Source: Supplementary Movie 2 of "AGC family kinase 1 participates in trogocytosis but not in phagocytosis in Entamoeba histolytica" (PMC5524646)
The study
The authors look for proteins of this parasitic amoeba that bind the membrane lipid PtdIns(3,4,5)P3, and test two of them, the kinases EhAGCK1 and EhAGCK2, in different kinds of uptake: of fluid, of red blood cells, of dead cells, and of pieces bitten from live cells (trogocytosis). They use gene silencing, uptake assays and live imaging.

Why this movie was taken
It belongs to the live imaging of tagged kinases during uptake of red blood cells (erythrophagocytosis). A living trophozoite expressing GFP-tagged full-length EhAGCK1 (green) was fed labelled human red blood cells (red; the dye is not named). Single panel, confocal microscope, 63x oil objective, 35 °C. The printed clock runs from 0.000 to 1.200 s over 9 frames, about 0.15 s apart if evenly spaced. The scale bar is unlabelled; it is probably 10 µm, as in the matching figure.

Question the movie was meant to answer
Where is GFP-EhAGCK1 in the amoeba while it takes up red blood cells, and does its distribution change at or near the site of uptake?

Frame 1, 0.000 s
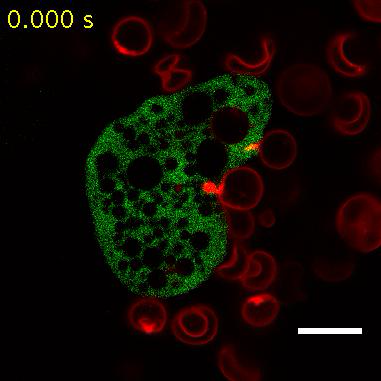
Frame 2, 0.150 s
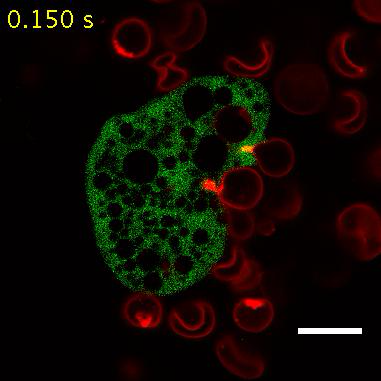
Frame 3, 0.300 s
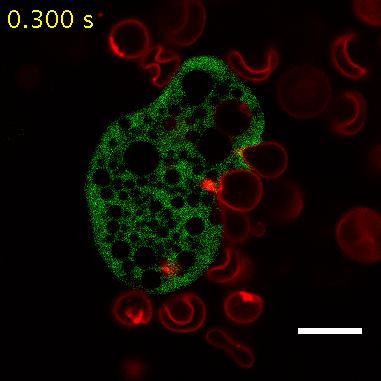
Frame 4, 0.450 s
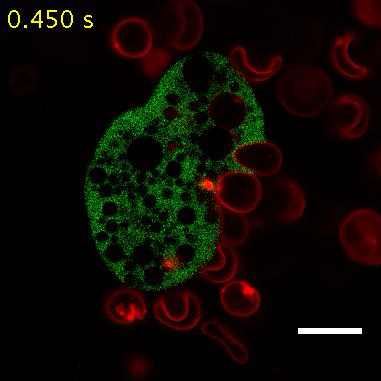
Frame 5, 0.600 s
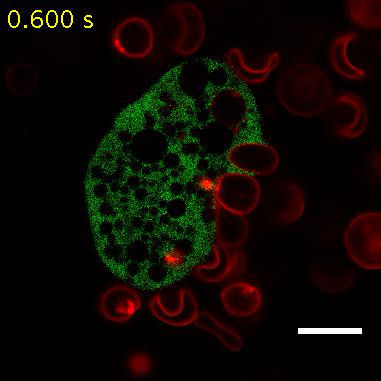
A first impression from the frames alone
GFP-EhAGCK1 is densest at a young pinch, while an equally bright knob lacks it. In frames: the cytoplasm around the prey-label streak holds the densest GFP in the amoeba (about 1.5 then 1.7 times clear cytoplasm, from the notes). It falls to ordinary levels at 0.300 s as the streak shrinks. The knob at the first red cell is equally rich in prey label but has little GFP, so bleed-through of prey label is an unlikely cause. Known: this kinase has been reported at trogocytic tunnels. Inference: EhAGCK1 may mark only an early or actively pulling phase of a narrow contact and leave before the bite matures, so the two sites would be the same process at different ages. Crowded vacuole-free cytoplasm remains an alternative.

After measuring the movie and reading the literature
Kinase GFP is brightest at one pinched red cell
At one of two narrow red-cell contacts in one amoeba, a GFP-tagged kinase said to ignore red-cell eating is briefly about twice as bright as average cytoplasm, and the bright spot is gone when the cell is swallowed; whether this is true recruitment is untested.

The tests that would settle this, a free cytosolic marker, bleed controls and repeated pinches, cannot be run on this movie. What follows is one event: 1 of 2 narrow contacts, 2 of 9 frames, one amoeba.

Amoebae swallow prey whole or nibble pieces from it. The source paper concludes that EhAGCK1 serves only nibbling: it lines tunnels drawn from live cells and shows no preference during red-cell uptake.

In the first two frames a thin red finger of a red cell enters the amoeba, and the brightest GFP in the cell lies on it: 1.97 and 2.30 times the median of red-poor amoeba, where no other spot passes about 1.8. The first reader placed it in the surrounding cytoplasm; the peak is on the finger, 2-4 pixels from the red peak. By frame 3 only a residue remains; from frame 4 the red cell lies in a wide cup and is swallowed.

A neighbouring knob, equally red and similarly saturated, has little green, and red cells outside have about 2%. Frame 2 survives bleed of about 16%, frame 1 only 7%; if all knob green were bleed, both become ordinary. The luma bound also supports frame 2 but not frame 1. Frame 2 therefore carries the claim.

Other results weaken it. Local contrast at the streak is matched by 2.8% of ordinary positions in frame 2, or 10% after 8% bleed. Pseudopods of the same reporter, touching no prey, reach 2.25 times the median in Movie 4 and more in Movie 6, where a dimmer cell lowers the median. The streak is exceptional within its cell, not for the reporter.

The measure does find known cases: 4.6-5.7-fold at the tunnel in all 12 Movie 4 frames, and at most 1.0 on dead prey in 8 sampled Movie 6 frames.

Brief tunnel-like recruitment is the leading reading, at about 45%; squeezed clear cytoplasm and bleed remain live. That the two sites are early and late forms of one bite is not supported: the pinch becomes whole-cell uptake, and the knob's start is unseen. The authors' scheme puts EhAGCK1 at later tunnels.

The paper prints these frames but reports no enrichment and quantifies only later times. Its two further red-cell montages show no clear streak, and silencing leaves red-cell uptake normal. The nearest paper I opened is the source itself; what is left as new is a possible red-cell instance of its tunnel signal. No later paper reports it in the passages read. It is a lead for a replicate, not a mechanism.

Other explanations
1. Clear, dense cytoplasm squeezed at the contact (about 28%). For: the reporter is bright in vacuole-free pseudopods, up to 2.25x in Movie 4; in this movie clear zones and the frame-3 lip reach 1.6-1.8x. Against: the peak sits on prey material, which should displace cytosol, and no clear zone in this amoeba reaches the streak's level.
2. Bleed-through or green emission from a label- or pigment-rich fragment (about 20%). For: peaks coincide; 20% bleed removes the excess. Against: the knob and outside red cells give much less green at similar red. Red saturation hides the true red ratio.
3. Focus, out-of-plane motion, compression (about 7%). Could explain the disappearance; compression is unlikely to make the frame-2 luma.

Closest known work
Nearest: PMC5524646 (source, opened): same kinase on narrow tunnels into live CHO and Caco-2 cells, lost from trogosomes. Left as new: a possible, brief, weaker signal at one red-cell pinch, where the paper states none.
PMC8616307 (review, passages opened): AGCK1 at the trogocytic tunnel, exclusive to trogocytosis; partial red-cell ingestion by other amoebae; no AGCK1 at red cells in passages read.
PMC9122207 (passages opened): EhPTEN1 transiently at trogocytic tunnels and phagocytic cups; different protein.
PMC11642994 (passages opened): biochemistry of EhAGCK1/2, repeats exclusivity; no red-cell localisation in passages read.
PMC4066688 (searched for pinching terms): red-cell uptake video; nothing matching found.
PMC7197785 (abstract opening only): EhC2B at pseudopods and cup tips; different protein.

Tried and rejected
Ring-distance profiles around the thresholded streak returned almost no pixels (mask too strict); replaced by disc means and transverse profiles. Disc/ring contrast is confounded by vacuoles: its unimpressive frame-1 and frame-2 results are reported as evidence against, and its high frame-3 value (2.22) is not used in favour. Rejected: 'the cytoplasm around the streak is densest' (the peak is on the streak). Not supported: 'same process at different ages'. My first draft said 2.3x lies above any clear zone; that holds only within this movie. Movies 3 and 5 carry EhAGCK2 and are not replicates.

